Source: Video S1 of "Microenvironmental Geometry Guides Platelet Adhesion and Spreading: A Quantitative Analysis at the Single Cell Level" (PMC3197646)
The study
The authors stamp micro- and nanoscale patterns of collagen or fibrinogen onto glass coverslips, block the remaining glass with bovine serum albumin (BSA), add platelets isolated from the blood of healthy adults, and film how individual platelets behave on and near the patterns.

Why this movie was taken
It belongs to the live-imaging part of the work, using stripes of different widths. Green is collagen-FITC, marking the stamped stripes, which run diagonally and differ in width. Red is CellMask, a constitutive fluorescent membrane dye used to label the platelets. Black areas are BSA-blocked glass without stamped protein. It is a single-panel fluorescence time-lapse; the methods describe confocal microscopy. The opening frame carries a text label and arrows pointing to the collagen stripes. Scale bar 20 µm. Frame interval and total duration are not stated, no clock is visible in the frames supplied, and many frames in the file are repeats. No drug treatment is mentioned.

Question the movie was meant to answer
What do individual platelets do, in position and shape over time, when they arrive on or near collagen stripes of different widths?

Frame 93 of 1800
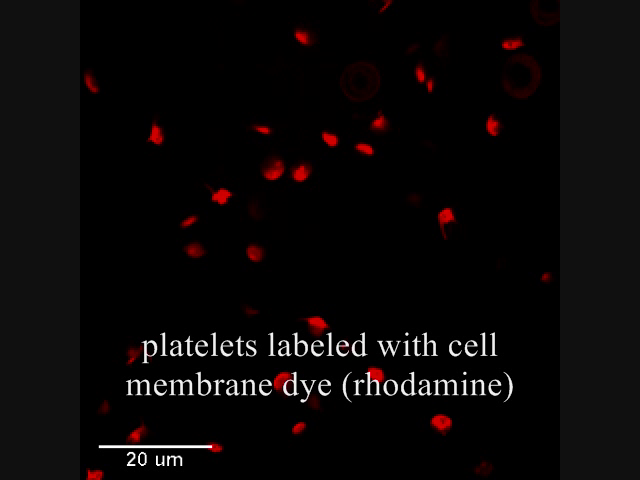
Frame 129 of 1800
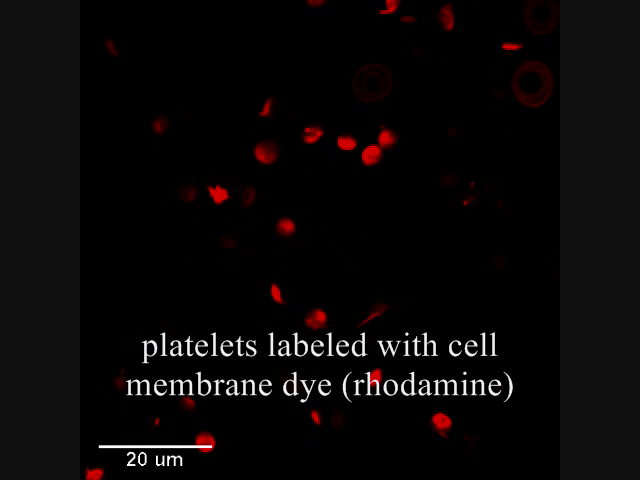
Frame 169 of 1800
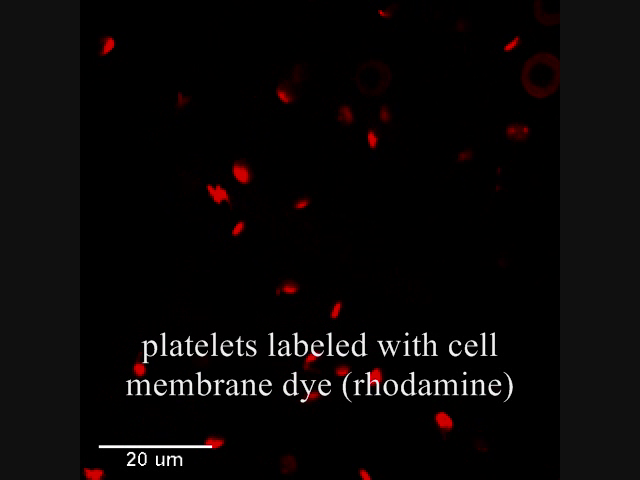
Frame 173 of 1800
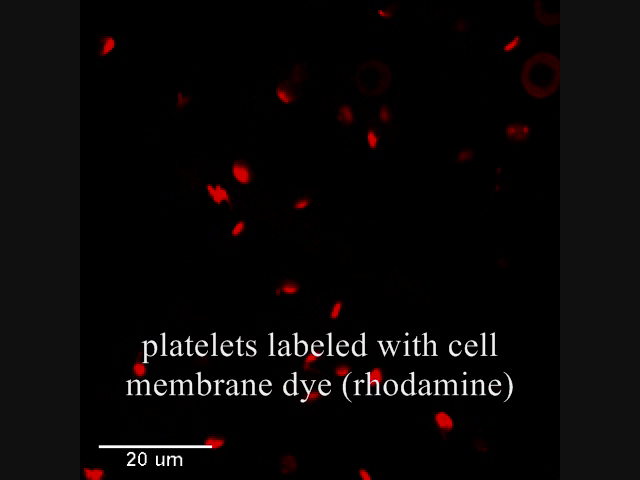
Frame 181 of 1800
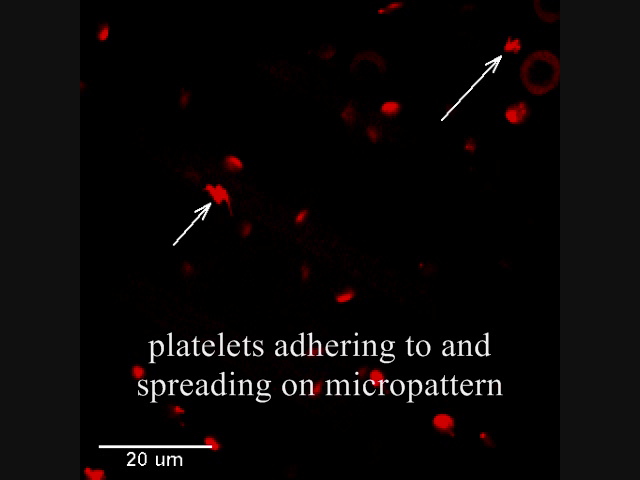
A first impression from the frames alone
Both platelets that spread moved from the ligand border onto the collagen, in opposite directions. Seen: after allowing for the roughly 2.5 µm drift shared by other held cells, the main cell started astride one edge of its stripe and the upper-right cell just beside its own. Each shifted about 2 µm onto collagen around the time it began to spread. The opposite directions argue against flow or stage drift. Inference: filopodia that found ligand, or a lamella growing only on the ligand side, re-centred the cell. Known from other work: platelets can move up fibrinogen density borders. Here the ligand is collagen, there is no added flow, and spreading seems to follow relocation. The cells may find the protein by local searching and not only by landing on it.

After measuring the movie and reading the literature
Edge-landing platelets shift onto collagen and spread
Two of three blood platelets held within 2 micrometres of a thin collagen stripe's edge moved about 1.5 to 2 micrometres onto the stripe, in opposite directions, as they spread, which the movie's own legend already says of those two.

Cause and mechanism could not be tested here: there is no inhibitor, no contact imaging and no collagen channel during the red sequence. What can be measured is position, and there the first reader was right. Both platelets that spread (2 of 2) moved onto collagen, in opposite directions.

The collagen leaks faintly into the red channel, so cells can be placed relative to the stripes themselves. The main cell began 1.5 µm from the centre of its stripe, astride the edge. The upper-right cell began 2.3 µm from the centre of its thinner stripe, just outside it on the opposite side. Both ended within 0.4 µm of centre, under either drift correction. The side of each cell lying on BSA withdrew, so one-sided growth is not the whole story.

Three measurements count against a stronger claim. First, of three platelets held within 2 µm of a stripe edge, only two crossed; the third hovered 1-1.7 µm outside for about 270 file frames and left unspread. Second, held cells far from any stripe wandered sideways by up to about 1 µm. The two shifts, 1.6 and 2.0 µm, exceed this but not by much. Third, in the main cell the shift and the growth in area overlap, so it did not relocate first and spread later. The upper-right cell moved before it lengthened, but had tumbled for hundreds of frames, so passive capture is possible.

Filopodia are seen in the main cell before and during its shift, and a protrusion points stripeward in the other. That they pull the cells is inferred.

The three other movies add four edge cells that shifted onto protein: one in S2, two in S3 and one in S4, the last remaining partly on BSA. A cell already inside the S3 stripe showed no net shift. The authors chose these clips to show the behaviour, so they give no rate.

The source paper already reports this. The legend of this movie describes both cells, and the Results say platelets within filopodial reach move onto the pattern and spread. All four figures were viewed; Supporting Information S1 was not available. Among other papers opened, the nearest shows platelets migrating toward higher fibrinogen across a border, and attributes the guidance to Arp2/3-dependent lamellipodia. Another reports haptotaxis on IgG micropatterns.

What is left as new is measurement: two displacements of opposite sign, their timing, and one near-edge cell that did not follow. The local-search idea is the authors' own, and ending centred is partly what a cell-wide stripe must produce. It deserves a low score for discovery.

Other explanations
1. Biased spreading only: lamella grows on collagen and the centroid follows. It supplies much of the main cell's shift (near side advanced about 2.5 µm, far side withdrew about 1.3) and of the S4 cell's. It does not fit the upper-right cell, whose whole outline moved about 2 µm. Sole cause about 15%; contributor, likely.
2. Passive capture of a loosely tethered cell: the upper-right cell tumbled from frame 91 to about 550, and far cells wander by up to 1 µm. Not excluded for that cell; about 30%.
3. Stage drift or flow: rejected as the cause by registration to the stripes and opposite directions; under 3%.
4. Identity swap at upper right: other platelets touch it at frames 319-463; about 10%.
5. Geometric inevitability: a cell confined to a stripe about its own width must end centred. True of the end state; does not itself give trailing-side withdrawal.

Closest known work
PMC3197646 (source, opened) is nearest: same two cells, same claim in words; left as new are only the measured displacements, their opposite signs, the timing and the one near-edge cell that did not follow. PMC7666582 (opened passages): platelets at a border of high and low fibrinogen polarise and migrate to high density; CK666 abolishes this, leaving filopodia extended into both regions. Differs in ligand, and argues for lamellipodia rather than filopodia as the guiding structure. PMC9139458 (opened passages): human platelet haptotaxis on IgG micropatterns needing the cytoskeleton; different ligand. PMC7281675 (opened passages): filopodia extend while platelets still translocate on collagen IV or fibrinogen; uniform coatings. PMC13136703 and PMC4776100 appeared in searches, not opened.

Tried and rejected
Drift from held cells was replaced by collagen bleed-through in red. Green carries no stripe signal in the red sequence. Bright-core tracking is limited by saturation, so outline percentiles are the main evidence. The first S3 edge fit was wrong and was replaced by one line fitted to the time-median pattern, which moves by only 0.2 px. The first six-cell control set was hand-picked; it was replaced by all automatically held tracks, which widened the null spread to about 1 µm and turned up the near-edge cell that did not cross. Area dips in the main cell near frames 871-930 and 1229-1300 look like focus or dimming and were not interpreted. Time per frame was not established, so timing is in file frames.

